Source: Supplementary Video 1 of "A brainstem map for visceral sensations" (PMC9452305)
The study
The authors use two-photon calcium imaging in living mice to record neurons of the nucleus of the solitary tract (NTS), a brainstem region that receives vagal and other inputs from the body, while stimulating the gut and upper airways. Part of the cerebellum is removed and a cranial window is fixed over the dorsal brainstem.

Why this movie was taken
It is part of the description of the imaging preparation, comparing two recording conditions. The same mouse is shown with isoflurane anaesthesia (left, labelled Anesthetized) and without it (right, labelled Awake). The greyscale signal is most likely H2B-jRGECO1a, the study's standard virus-delivered red calcium indicator, which is held in neuronal nuclei and brightens when calcium rises; the caption does not name it. No organ stimulus is mentioned. No clock or scale bar is shown; the study's usual field is about 509 µm wide, but this is not stated for this movie.

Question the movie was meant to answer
How do the recordings from the NTS compare over time, in position and in signal, between the anaesthetised and awake states?

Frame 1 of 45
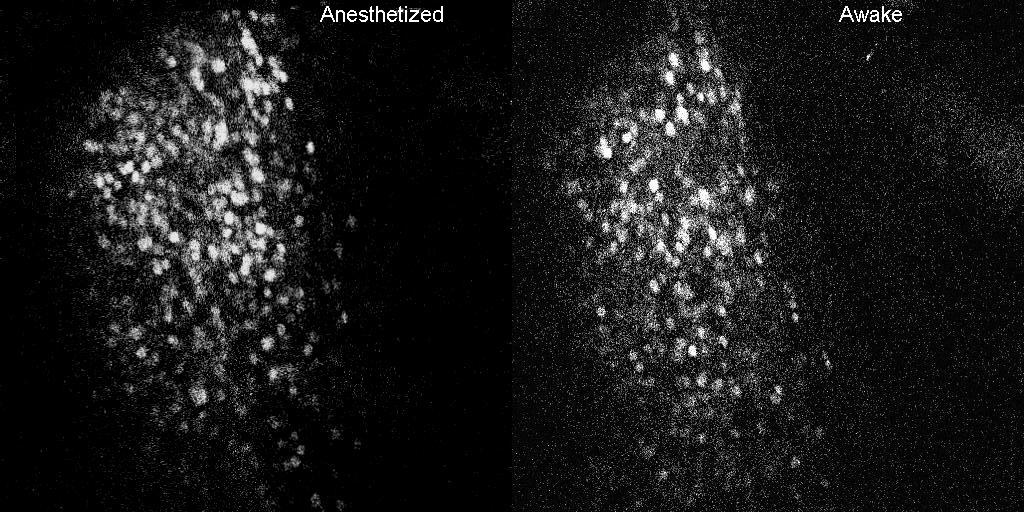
The nucleus of the solitary tract (NTS) is the brain's first relay for signals from internal organs: vagal sensory axons release glutamate onto its neurons, local inhibitory cells sharpen their responses, and the output drives reflexes such as swallowing and gut control. When these neurons fire, calcium enters the cell and spreads into the nucleus, where an H2B-anchored indicator, probably the one used here, brightens slowly and smooths over individual spikes. Here each neuron accordingly appears as a compact, separate spot rather than a cell with processes. The labelled neurons form a dense elongated population with a fairly sharp edge on one flank, which may follow the border of the nucleus or the limit of viral expression.

The test is whether this population holds its position and signal without isoflurane, which generally enhances inhibition and dampens excitatory transmission, while waking restores movement that can shift the brainstem. In both states many neurons are already resolvable at rest. The awake field shows fewer bright nuclei over a grainier background, but this need not mean quieter neurons, since focal plane and display gain may differ. Brightness in one frame mixes indicator level with calcium, so activity has to be judged from change over time.

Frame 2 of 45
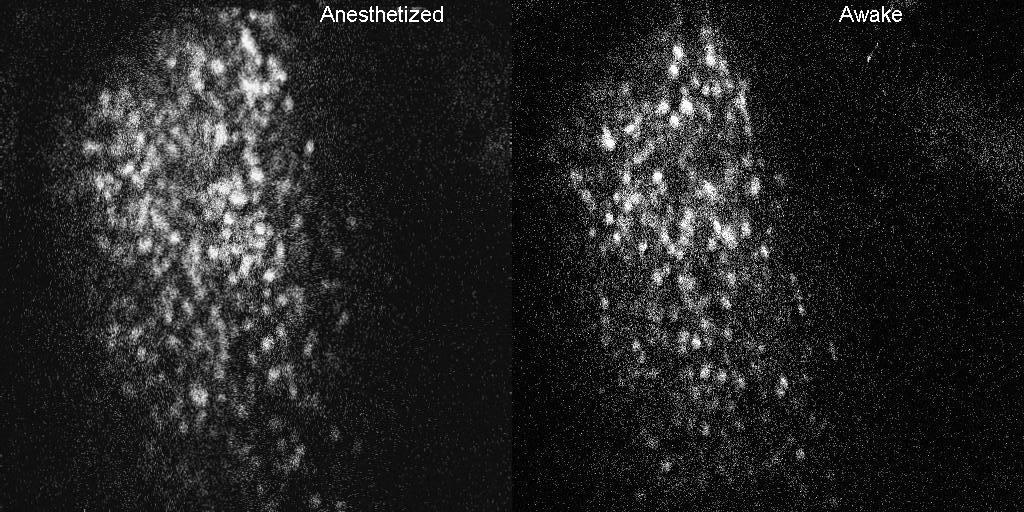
The brainstem moves in the awake animal while staying nearly still under isoflurane. Without anaesthesia, the labelled NTS neurons shift together by a little under one nuclear width toward the densest end of the population, away from the sparse tail, and slightly outward toward the sharp flank. Because they keep their relative spacing, the tissue is being carried almost as one block rather than cells moving within it. Breathing, swallowing or postural effort probably pushes the brainstem against the fixed window, though one interval cannot say which. A few awake nuclei also dim or stretch, which residual movement or a small change in depth could produce without any change in calcium.

Under anaesthesia the same nuclei hold their places, but the cells stretch slightly along the population's long axis and look softer. A uniform haze also appears, even over unlabelled tissue. The haze points to a change in display level rather than a population-wide calcium rise, and the stretch to a very small movement, so the earlier contrast in graininess between the two states is weakened. No neuron yet shows a convincing calcium response of its own.

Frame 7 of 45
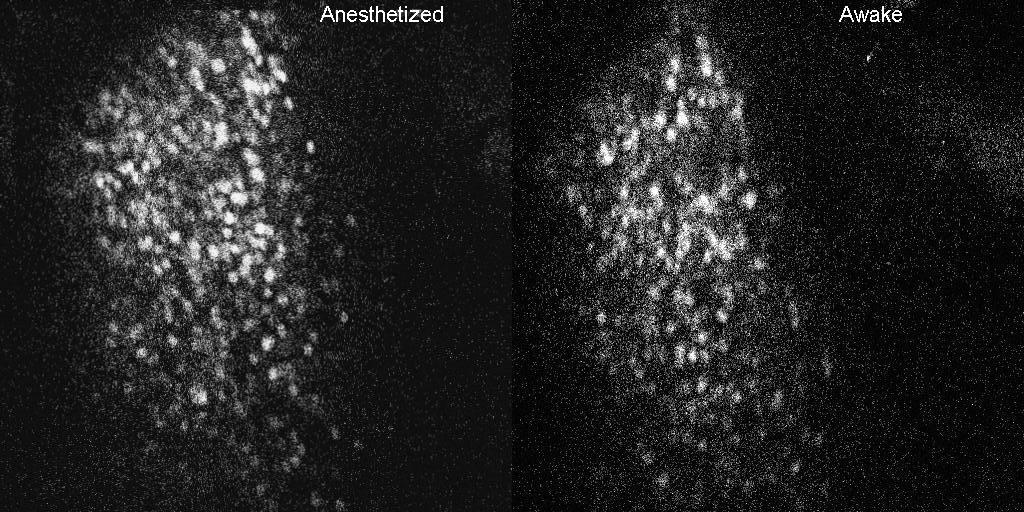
Without anaesthesia, the brainstem is rocking back and forth rather than drifting. The NTS neurons move together toward the sparse tail, then back past their starting position, return almost to it, and now sit about one nuclear width toward the tail again. In between, nuclei smear and at one point dissolve into haze, then reappear in nearly the same pattern of bright and dim cells. The tissue therefore seems to spring back elastically, and this fading and recovery is better explained by movement, probably including some in depth, than by neurons falling silent and firing again. Breathing or swallowing could drive it, but with no time scale its rhythm cannot be matched to either.

Under isoflurane, the neurons hold their places and have regained crisp outlines, so the earlier softening was transient. Small brightness changes there do not yet single out any responding cell. Awake traces will need motion correction, and movement in depth cannot be fully undone by realigning the image.

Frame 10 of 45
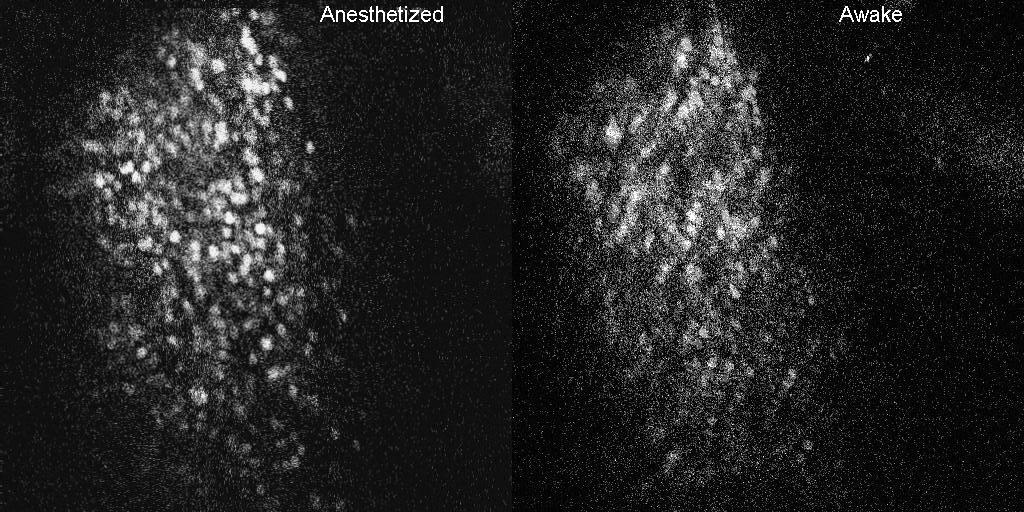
The brainstem is moving further and less simply in the awake animal. The labelled neurons first sharpen as they shift slightly away from the sparse tail, settle back a little, then jump together by one to two nuclear widths toward the dense end. In that last step many nuclei stretch into oblique streaks, roughly along the direction of the jump, so the tissue was probably still moving while each image was being scanned. Tail neurons dim and haze rises at the same time, which suggests movement in depth as well. A shared loss of contrast like this does not look like many neurons falling silent, although it could hide real calcium changes in single cells.

Under isoflurane, the neurons stay in place but soften once and recover. The softening is therefore recurrent rather than a single event, perhaps from small breathing movements that persist under anaesthesia. No neuron shows a convincing response of its own in either state.

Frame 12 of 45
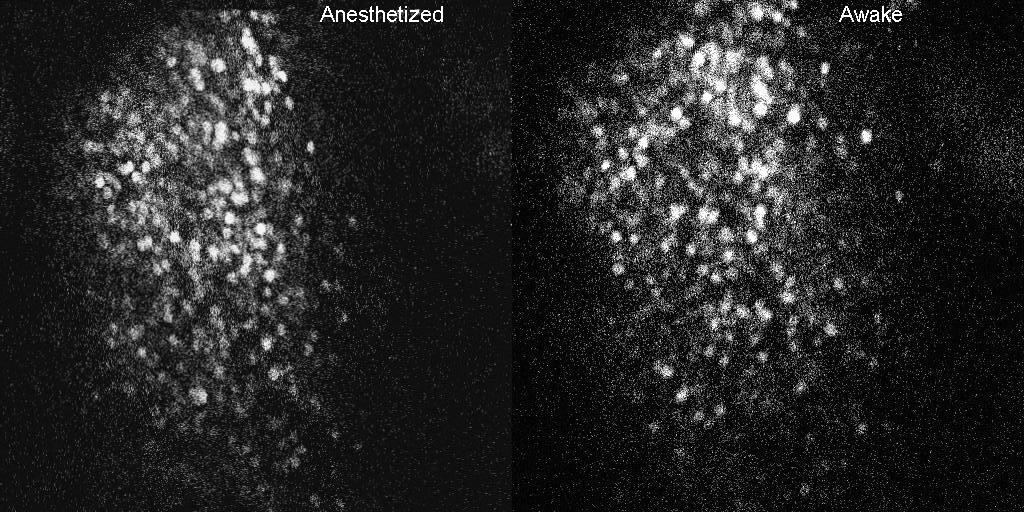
Without anaesthesia, the brainstem now makes by far its largest movement. The labelled NTS nuclei first regain compact outlines near their previous positions, confirming that the streaks came from movement during scanning. Then most of the population is carried about seven nuclear widths toward the dense end. Cells on the opposite flank also move about one width outward and those by the sharp flank more than three, so the population widens as it slides. With those shifts allowed for, much of the earlier pattern can be matched, so these are mainly the same neurons in a new place.

The match is weaker toward the sharp flank: that edge disappears, bright nuclei appear beyond it, and the nucleus at the flank becomes about twice as bright. Tilt or a change in depth there explains this better than a burst of calcium, though a rise in single cells cannot be excluded. A postural effort that moves the neck, or a swallow, could cause such a displacement, but neither is visible. If cells leave the focal plane, image realignment cannot recover their signal.

Under isoflurane, the same neurons stay in place with almost unchanged sharpness and no clear individual response.

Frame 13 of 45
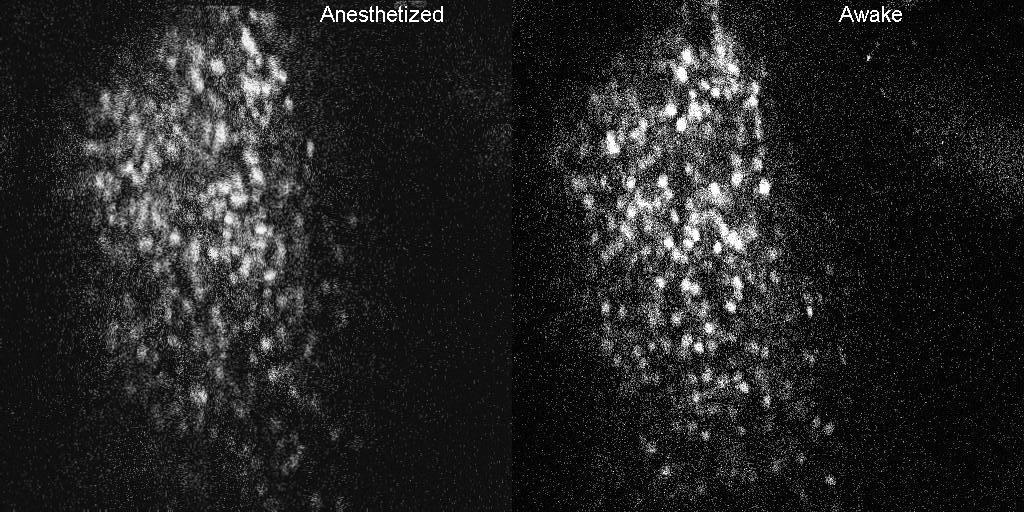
Without anaesthesia, the brainstem swings back toward the sparse tail by about seven nuclear widths, almost undoing the last displacement, with a smaller inward component. Several groups of neurons keep their recognisable arrangement, showing that much of the same layer has been carried rather than replaced. They shift inward about twice as far near the sharp flank as on the opposite flank, so the tissue narrows again after its widening, as soft tissue would when a push is released. The flank is sharp again, and bright nuclei beyond it have no clear match, probably because they left the focal plane. The flank nucleus stays brighter than before the excursion, and many other nuclei are somewhat brighter too; a slightly different resting depth or a calcium rise could each explain that.

Under isoflurane, the same neurons hold position but stretch slightly along the population's long axis. At least some of the softening is therefore small movement, perhaps from breathing, rather than loss of signal. No individual calcium response is clear in either state.

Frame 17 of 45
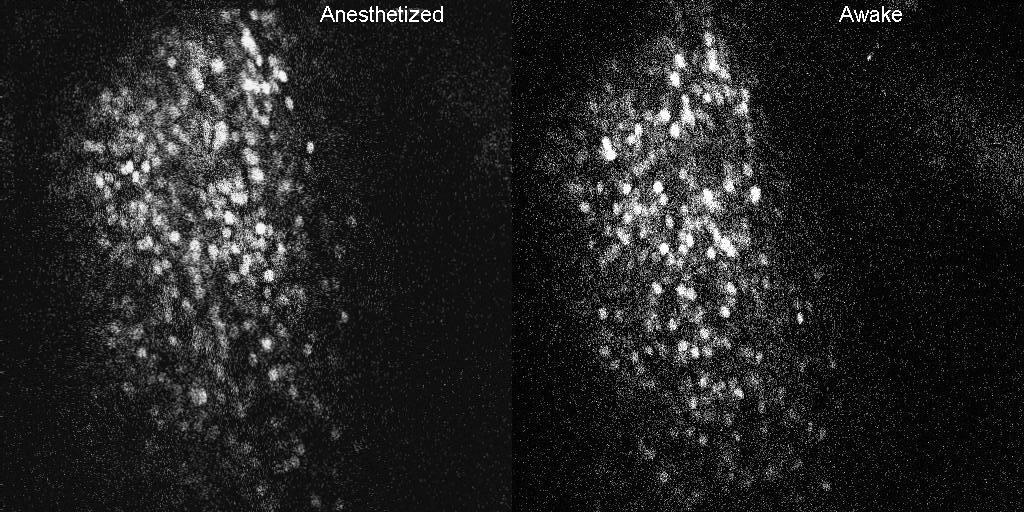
The brainstem comes to rest in the awake animal after its large swing. The labelled NTS neurons first smear while roughly holding their places, so the tissue was probably still vibrating during the scan. They then regain compact outlines and creep about half a nuclear width further toward the sparse tail and away from the sharp flank, by smaller and smaller steps. Most bright nuclei keep the same neighbours, so much of the same layer remains in focus. The typical nucleus is still somewhat brighter than before the swing, and the flank nucleus clearly so, while a few tail and flank cells are dimmer; a small lasting change in depth is the likeliest cause of such a mixture, but a modest rise in calcium would look similar. Awake movement therefore comes in bouts separated by quieter periods, when calcium is easier to judge.

Under isoflurane, the neurons hold position and sharpen again. A small group of bright nuclei on the flank opposite the sharp edge, which had faded in the smear, regains the brightness it had before, in step with bright cells elsewhere. That is recovery from movement rather than a local calcium rise.

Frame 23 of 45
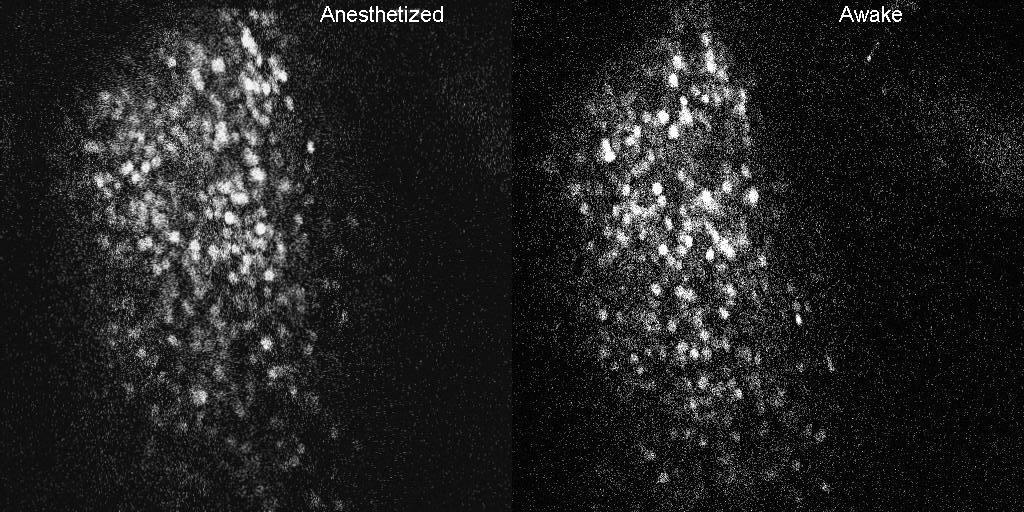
The awake brainstem is in a quiet spell, so almost the same NTS neurons stay in focus and mostly keep their positions to within a fraction of a nuclear width. The quiet breaks only once, when nuclei across the population shift by under one width toward the dense end, stretch along its long axis and lose contrast together, then return to compact outlines in nearly the same places. That brief, shared change fits a small movement during the scan, perhaps a breath or swallow, rather than calcium falling in many cells. Most awake nuclei regain similar relative brightness, and none shows a clear lasting calcium change of its own.

Under isoflurane, the tissue makes an even smaller brief movement: the neurons smear once and recover with almost no displacement. These episodes have now come at fairly regular intervals of about five or six frames, which strengthens the case for breathing, though without a clock the rate cannot be checked. The flank group fades and returns with sharpness and ends as bright as it began, so changing focus explains its behaviour.

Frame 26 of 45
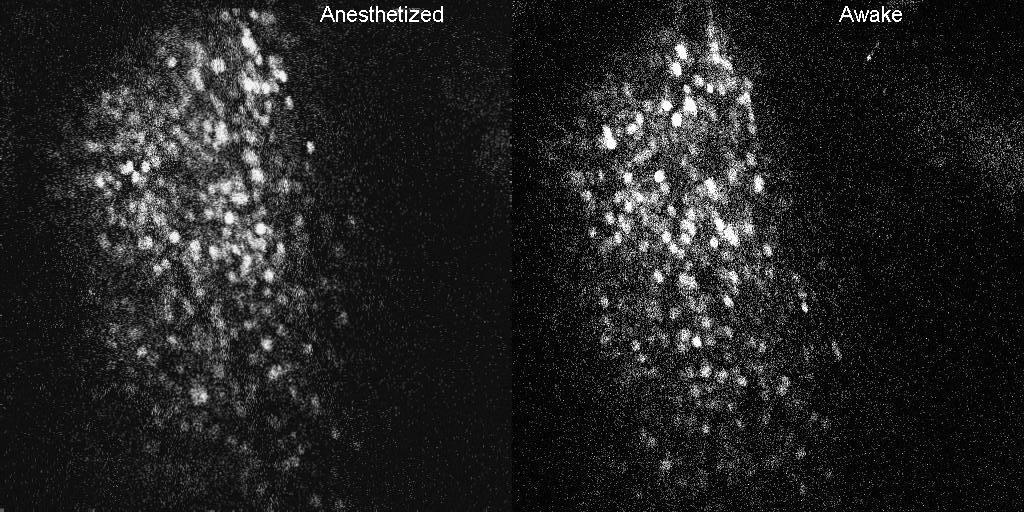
The awake brainstem starts to leave its quiet position. The NTS neurons first hold still, then creep toward the dense end of the population, and most of the roughly one-nuclear-width shift comes in a final step. Nearly all bright nuclei keep their neighbours, so this is again tissue carrying its cells. Those near the sharp flank also move outward while the opposite flank hardly moves sideways, a slight widening that hints at uneven deformation of the brainstem. A bright speck far beyond the flank stays put, which argues against a shift of the whole image. A postural or swallowing effort may be beginning, but neither is visible.

Under isoflurane, the neurons smear once along the long axis, then recover and stay compact in place, as a small breath could cause. The flank group dims slightly with the smear and regains its contrast with the others, which favours movement over a calcium change. No awake neuron shows a clear calcium response.

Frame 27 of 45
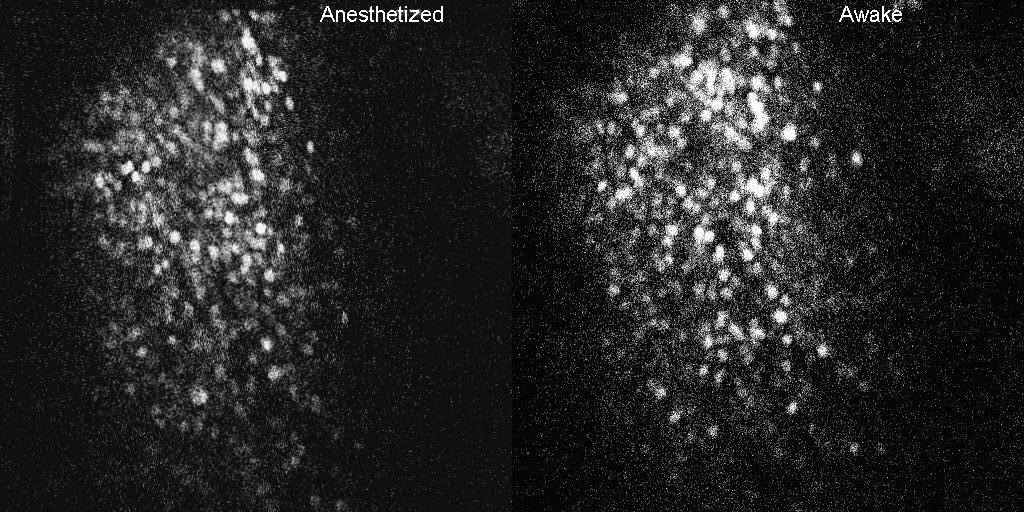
The creep of the awake brainstem becomes an abrupt displacement of about five nuclear widths toward the dense end. Cells on the opposite flank also move about one width outward and those by the sharp flank nearly three, so the population widens, loses its sharp flank, and has nuclei well beyond it. Allowing for that slide and widening, much of the earlier pattern can be matched, so most NTS neurons have been carried; the poorer match and new bright cells toward the sharp flank suggest tilt or a depth change there rather than many neurons raising calcium together. Most nuclei are compact, so the tissue has slowed or paused in this position.

The same constellation appeared at the height of the earlier large excursion, including the bright cell beyond the flank, only about two nuclear widths further along. The awake animal is therefore pushing its brainstem along nearly the same path, which suggests one repeated kind of effort, perhaps of the neck or a swallow. Whether it springs back will test that.

Under isoflurane, the same neurons hold position with steady sharpness, and the flank group shows no new rise.

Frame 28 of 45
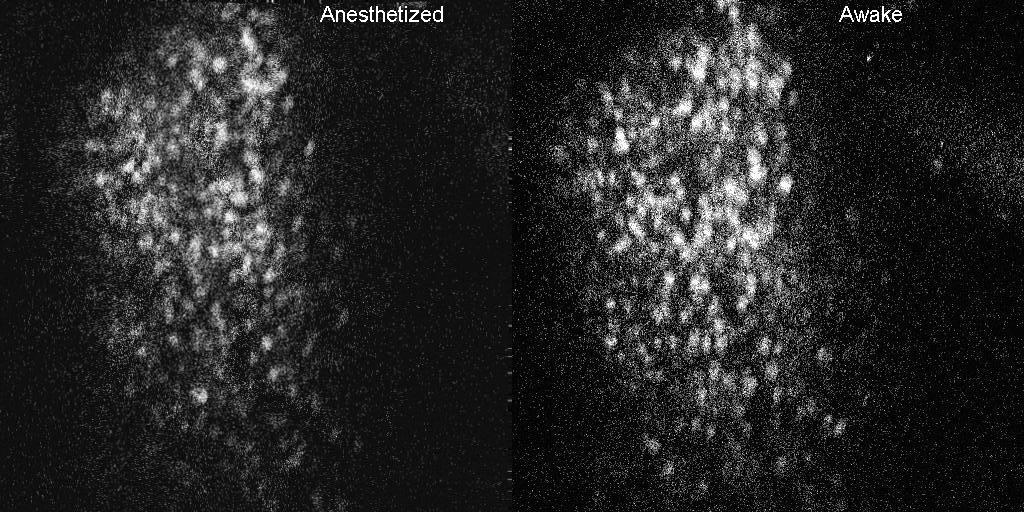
The awake brainstem swings back toward the sparse tail, so the displacement was elastic, as in the earlier large excursion. The bright flank nucleus, its elongated neighbours and several pairs deeper in the population all move about five nuclear widths along the long axis with their arrangement nearly unchanged. The same neurons are therefore being carried, with a slight sideways component that grows toward the tail, perhaps from rotation, shear or continued movement during the scan. The outward displacement is hardly undone yet. Many nuclei are also drawn out, so the tissue is probably still moving.

Depth changes too: cells beyond the sharp flank dim or vanish instead of moving with their neighbours, and the flank sharpens again. This supports some focal change in the last step, although rapid recoil makes a swallow or postural effort only a guess.

Under isoflurane, the neurons smear in place as in earlier episodes. The flank group fades along with bright cells elsewhere, as movement or defocus would cause.

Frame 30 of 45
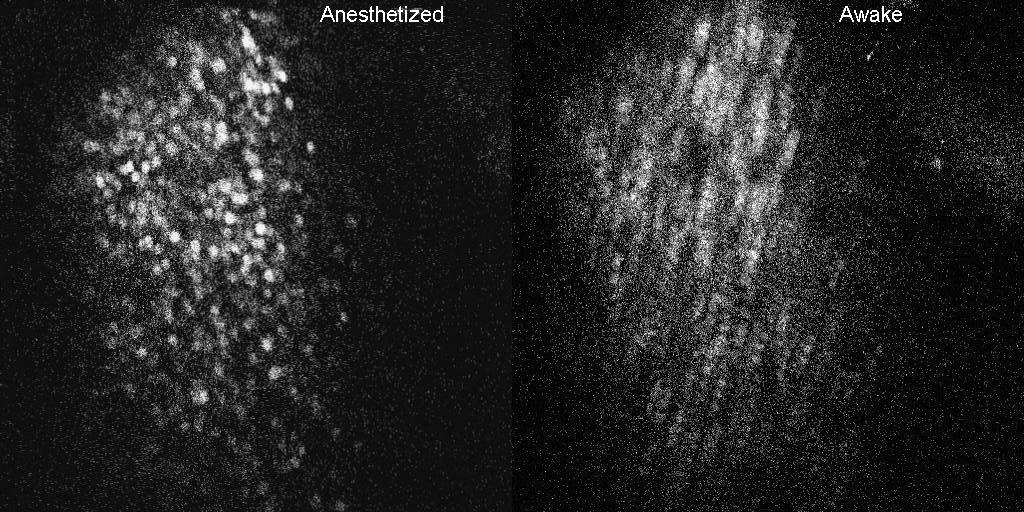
The awake brainstem settles only briefly before another vigorous movement. The NTS neurons first stay almost where the recoil left them and regain compact, bright outlines, which supports the idea that they had been drawn out by residual movement. The whole population then blurs into parallel oblique streaks several nuclear widths long. The bright flank nucleus and the pair beside it appear to shift about three to four nuclear widths toward the dense end, with a slight outward component. Specks far beyond the flank stay compact, so the tissue is moving rather than the whole image blurring. This rapid relapse suggests repeated effort, perhaps swallowing or straining, though slow rebound is possible. The shared dimming is best explained by light spread along each path and some loss of focus, so calcium cannot be read from single cells here.

Under isoflurane, the neurons sharpen in place. The flank group brightens again along with cells elsewhere, further favouring focus over a local calcium response.

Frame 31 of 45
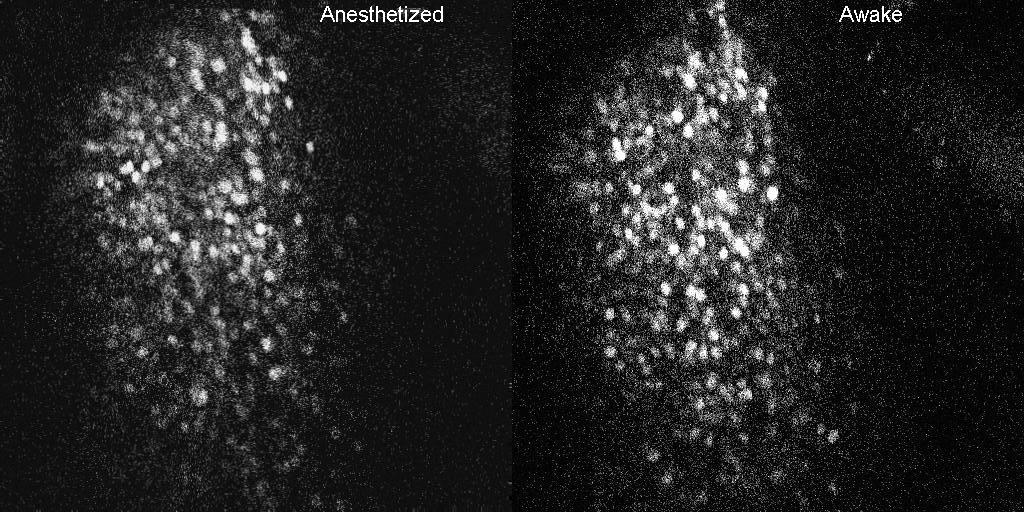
The awake brainstem springs back toward the sparse tail and slows, so the last movement was another brief elastic excursion. The bright flank nucleus returns by four to five nuclear widths, with a smaller inward component, roughly reversing its previous jump. Across the population the streaks collapse into compact nuclei and the sharp flank is restored. Dozens of neurons regain high contrast together, which fits light being gathered back into each nucleus and the layer returning to focus. A simultaneous calcium rise would not explain the reversed displacement. The quick reversal makes a short effort such as a swallow or strain more likely than slow rebound, though its cause is unseen. Calcium can be compared between cells again only now that the tissue has slowed, and this single recovery identifies no responding neuron.

Under isoflurane, the same neurons stay in place with steady sharpness. The flank group keeps pace with bright cells elsewhere, so nothing there suggests a calcium change of its own.

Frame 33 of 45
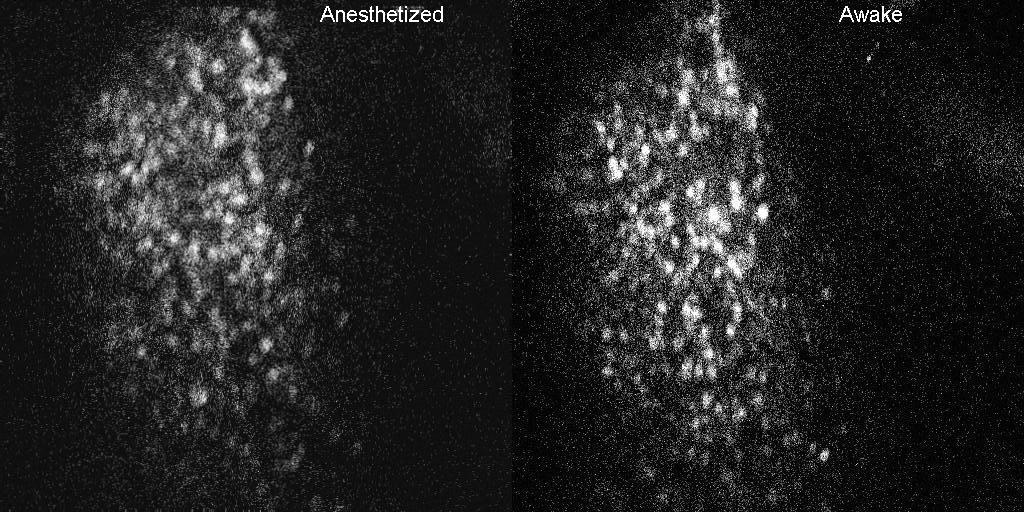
Without anaesthesia, the brainstem is still moving: the NTS population slides on toward its sparse tail, slowly at first and then about twice as far in the second step. The bright flank nucleus moves about two nuclear widths along the long axis and roughly one inward, while neurons on the opposite flank travel almost as far lengthwise but much less sideways. The tissue is therefore slightly narrowed or sheared as it moves, perhaps relaxing after the last effort, although a new movement is equally possible.

A few central neurons dim while some toward the opposite flank brighten or sharpen. A tilt or small depth change would explain this mixed pattern; calcium changes in individual cells cannot be excluded.

Under isoflurane, the neurons smear in place again, consistent with another breath. The flank group loses its prominence with the smear, so its brightness again follows sharpness rather than a clear calcium rise.

